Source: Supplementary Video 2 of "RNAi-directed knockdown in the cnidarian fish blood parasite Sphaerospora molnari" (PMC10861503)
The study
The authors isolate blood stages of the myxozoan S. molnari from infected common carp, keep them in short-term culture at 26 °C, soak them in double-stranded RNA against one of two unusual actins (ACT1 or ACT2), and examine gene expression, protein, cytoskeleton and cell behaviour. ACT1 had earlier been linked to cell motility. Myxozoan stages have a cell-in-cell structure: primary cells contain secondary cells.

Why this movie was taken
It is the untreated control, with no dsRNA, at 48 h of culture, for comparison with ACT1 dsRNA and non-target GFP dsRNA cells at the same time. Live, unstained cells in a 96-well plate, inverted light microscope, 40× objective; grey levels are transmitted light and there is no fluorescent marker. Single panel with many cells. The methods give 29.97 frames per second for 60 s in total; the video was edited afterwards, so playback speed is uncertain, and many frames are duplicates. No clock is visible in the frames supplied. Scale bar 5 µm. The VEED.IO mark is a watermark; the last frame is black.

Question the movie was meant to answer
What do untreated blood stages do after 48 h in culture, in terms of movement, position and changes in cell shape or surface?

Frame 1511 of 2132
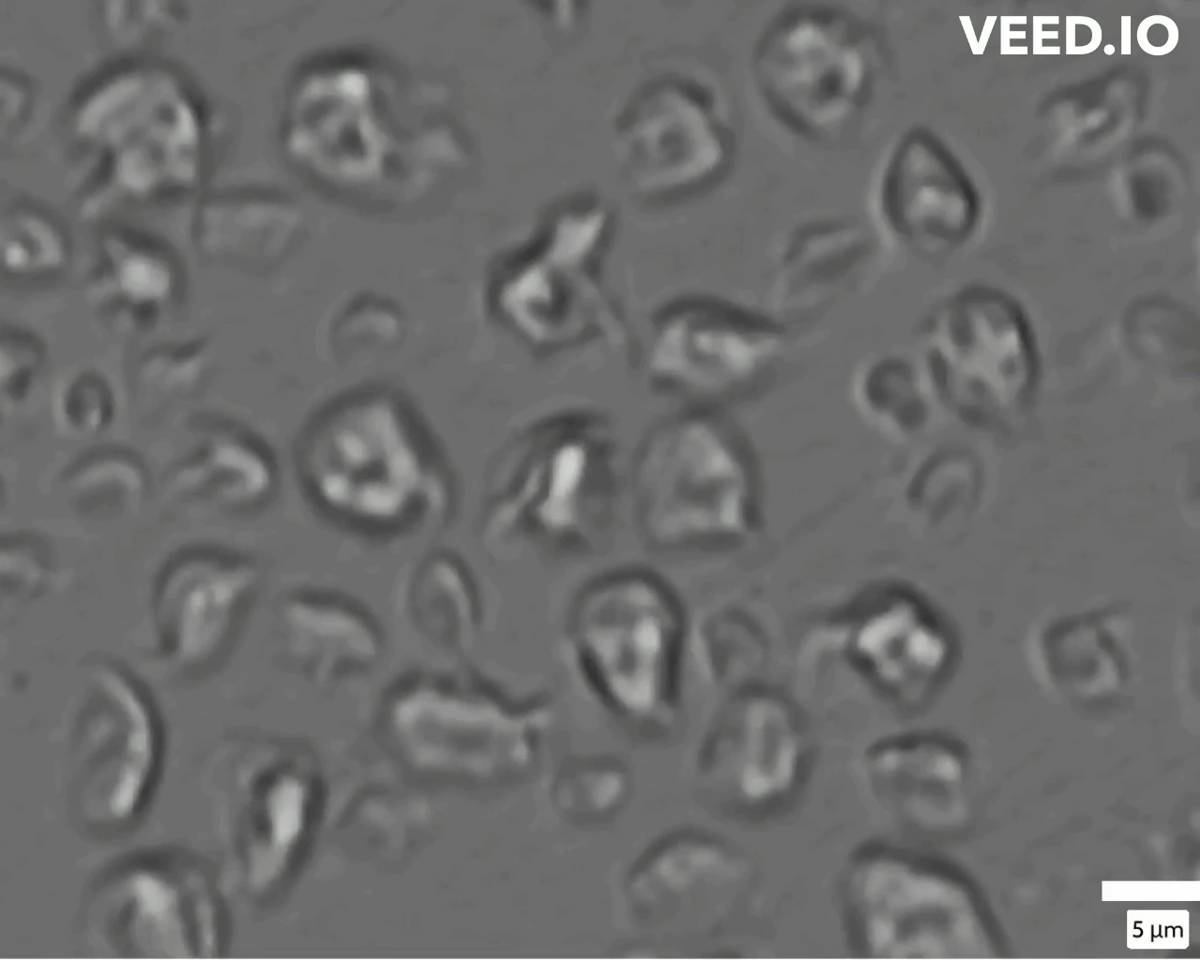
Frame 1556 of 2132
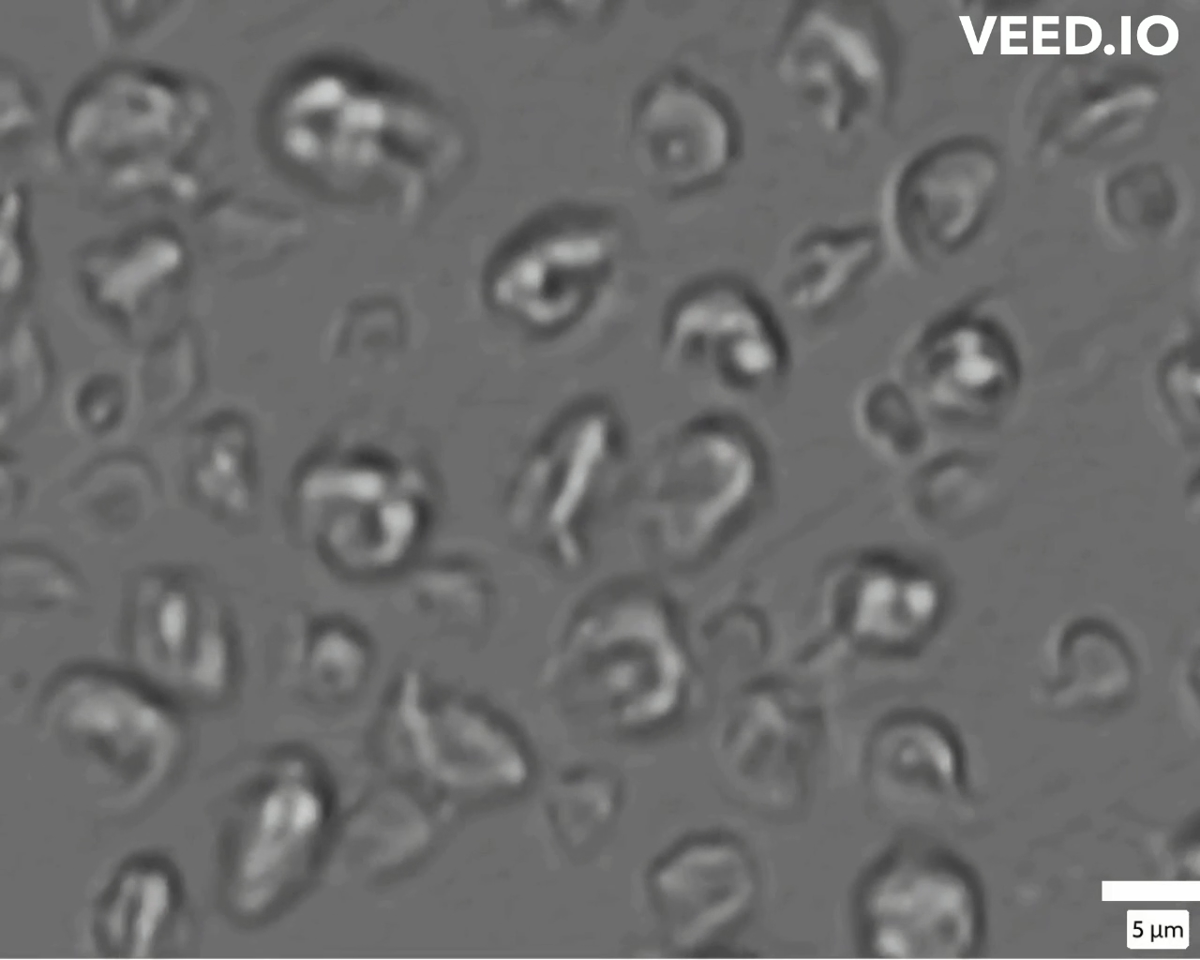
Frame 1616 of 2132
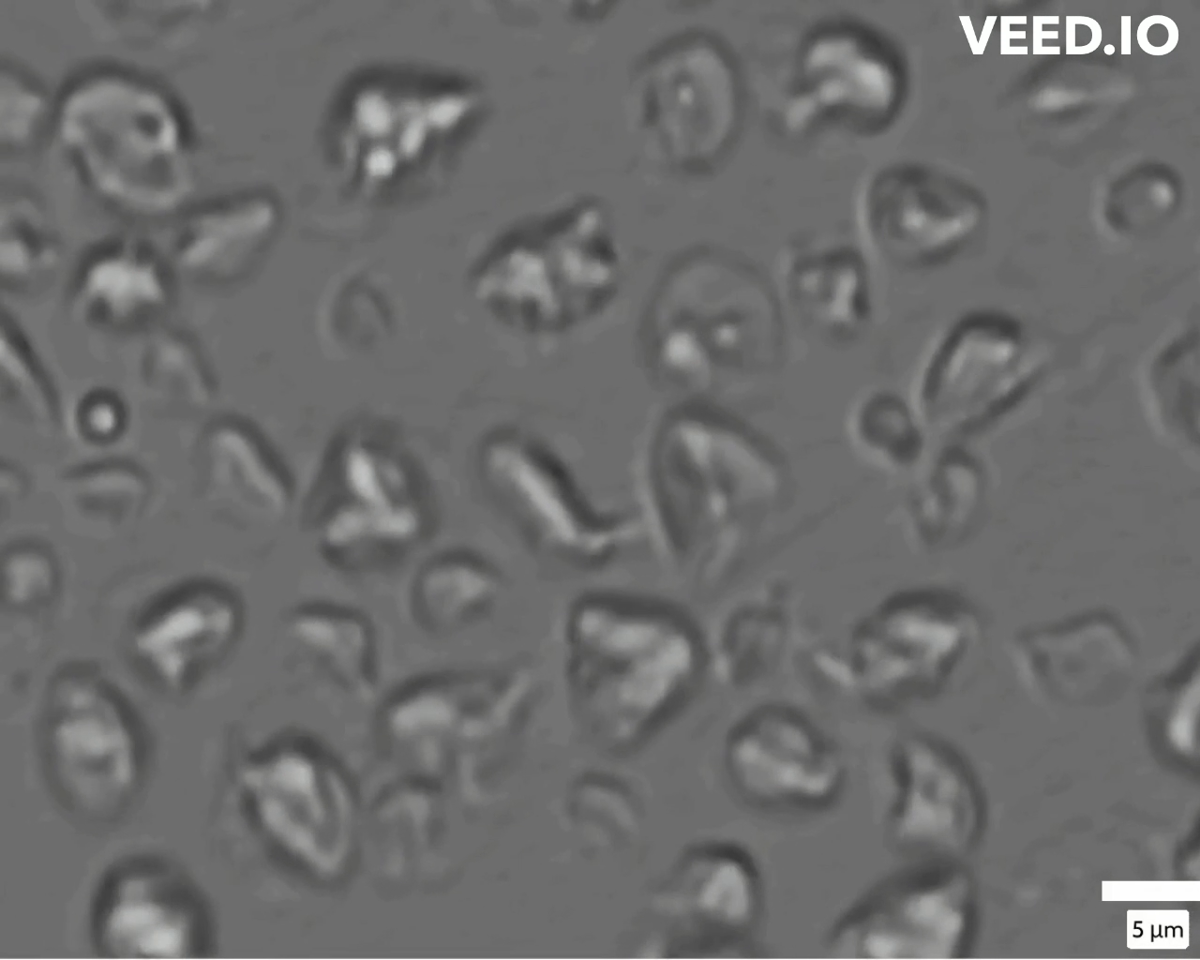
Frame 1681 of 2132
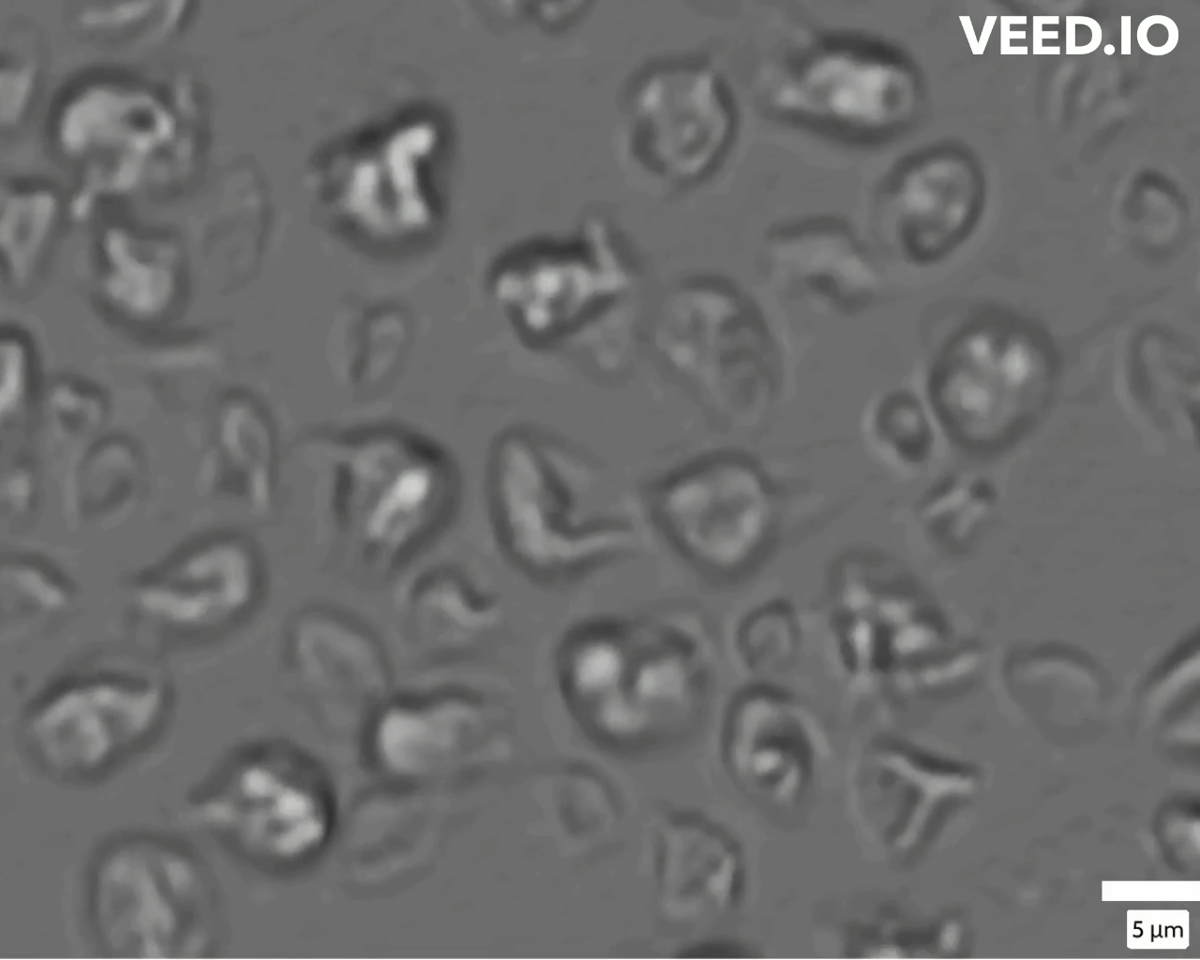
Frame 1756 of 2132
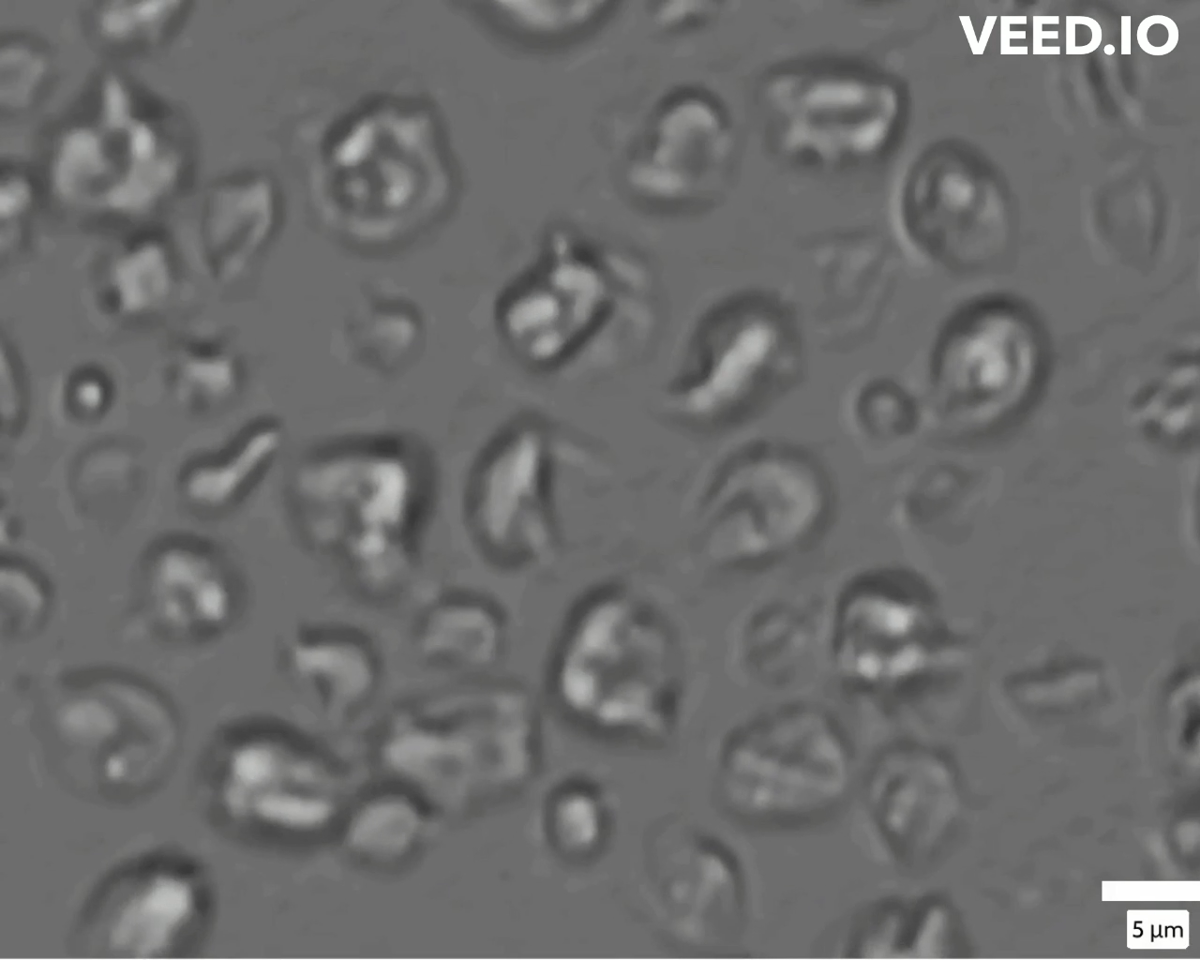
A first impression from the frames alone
One cell keeps a thread-like tail for long runs and the tail changes sides. Seen: a tail or point lies on the side facing the cell below the pair in 1511, 1556, 1591, 1616 and 1644, then on the opposite side in 1681, 1697, 1750 and 1756. It becomes a lower stalk and spikes in 1791-1803, and a long thread on the original side by 1851. The same cell also carried flaps and trailing sheets earlier (478-941). Earlier work describes short-lived folds without a fixed leading edge. Inference: this may be one durable appendage carried round as the cell turns, or polarity that flips between poles. Either would mean memory of a protrusion site beyond that of a single fold.

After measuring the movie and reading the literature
A tail that switches sides is several spikes
In one untreated fish-blood parasite, what looked like one tail hopping to the other side was a series of separate membrane spikes: in two of two well-resolved cases a new spike appeared while the old one was still there, and the pair then swung round together at a nearly fixed angle.

The first reader saw a tail on one side of a large Sphaerospora molnari cell, then on the other, and asked whether one appendage was carried round or the cell reversed its polarity. The tails are real: bright threads present in runs of decoded frames, with no splice-like jump. All that follows concerns one cell, with tips read by eye.

Two limits come first. The test of whether the interior turns with the tails is mixed: clear for one tail of four, dependent on disc size for two, and failed for one. Joint turning was not tested in any other movie.

At 1645 a new tail rises at the upper right while the left tail is still attached. In nine of nine shared frames the two are 129-149 degrees apart, though both swing clockwise, by 86 and 73 degrees over 1653-1677. The internal lumps turn about 70 degrees the same way at three disc sizes, and about 46 at the smallest. The right tail follows the interior step by step (r = 0.78, shift null maximum 0.55); the left does not (0.36, null 0.53). A second episode repeats the pairing: at 1761 a lower stalk appears while the right thread persists, and they stay 64-87 degrees apart in twelve of twelve frames as they sway. Interior coupling there beats the null narrowly at two disc sizes and fails at one.

So the change of side is not one lasting appendage: tails coexist, fold in and are replaced. Nor is it a clean flip, since the old tail outlives the birth of the new one. What survives of the first reading is carriage of spikes by a swing, probably of the whole cell, possibly in part of its outer membrane. Site memory is untested; the automatic test was confounded by the lighting axis.

This is close to what is known. The 2016 paper describes folds arising at once on different sides and rotating the cell, with no leading edge. The source paper calls this control normal tumbling; none of its four figures plots motility. What is left as new is small: paired spikes that hold their angle, and lifetimes near two seconds against a published 0.5-1 s. Threads in Video 3 last only 0.8-1.3 s, so the longer lifetime is not claimed in general.

Separately, Videos 3 and 6, labelled GFP dsRNA 48 h and untreated 24 h, are the same recording (three of three matched frames, correlation 0.97), with different scale bars. They cannot be separate controls; a file mix-up is possible and the cause is unknown.

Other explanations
1. One durable appendage carried round. For: the right tail of episode 1 tracks the interior. Against: two tails coexist in 2 of 2 episodes; the right tail folds in at 1709-1717 before another thread forms. About 4%.
2. Polarity reversal (the tail pole jumps while the cell stays put). For: the new tail rises about 148 deg from the old one within one 4-frame step. Against: the old tail survives another 32 frames, and in episode 2 the new stalk is only about 70 deg away. About 5%.
3. Outer membrane slides or sweeps over a still interior. For: left tail does not follow the interior (step r 0.36, null 0.53); episode 2 fails at one disc size. Against: right tail, episode 1. About 25% for at least part of the motion; compatible with separate spikes.
4. Favoured protrusion sector (site memory). For: the right side is reused at 1645-1705 and 1733-1805. Against: no gap-free body track between them, and the automatic side test was confounded. About 10%, compatible with the main explanation.
5. Tether to the small left neighbour, splice or optical artefact. Against: tails occur on free sides; differences are smooth. About 3%.

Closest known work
Nearest: PMC5159882 (Sci Rep 2016; opened). Same species; folds give an impulse that rotates the cell, emerge simultaneously on different sides, retract in 0.5-1 s, no leading or trailing edge. This already covers multiple spikes plus rotation. Left as new: only the frame-by-frame case of two spikes holding their angle while they swing, and spikes of about 1.6-2.3 s in one cell.
PMC10861503 (source; opened): names the movement, no tracks.
PMC6843538 (C. shasta 2019; opened): filopodia, lamellipodia, blebs of 6-36 s, static uropod filaments; adhesive and crawling, unlike this.
PMC3292617 (Ceratomyxa puntazzi 2012; opened): a rigid posterior extension of 8.1-13.9 µm; a stable tail in a travelling cell, whereas here tails are replaced.
PMC4328143 (stable-bleb cells; abstract listing only): a lead, not a test.

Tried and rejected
1. Automatic angle-time kymograph: neighbours crossed the ring and the tracked centre jumped; tips were hand-read instead.
2. Protrusion-side autocorrelation in Videos 3 and 8: mean cosine 0.34-0.42 at about 1 s, 0.23-0.25 at 8 s, but preferred directions cluster along one image axis in Video 8, as oblique-light thresholding would give; 4 and 14 tracks; none in the crowded main movie, where the script stopped. Not evidence of memory.
3. Left tail as rigid marker of the body: fails the step test.
4. Episode 2 as a clean repeat of interior coupling: passes narrowly at two disc sizes, fails at one; claimed only for the fixed separation.
5. A general claim that folds outlast 1 s: not kept, Video 3 threads last 0.8-1.3 s.
6. Video 6 as an independent control: same recording as Video 3.

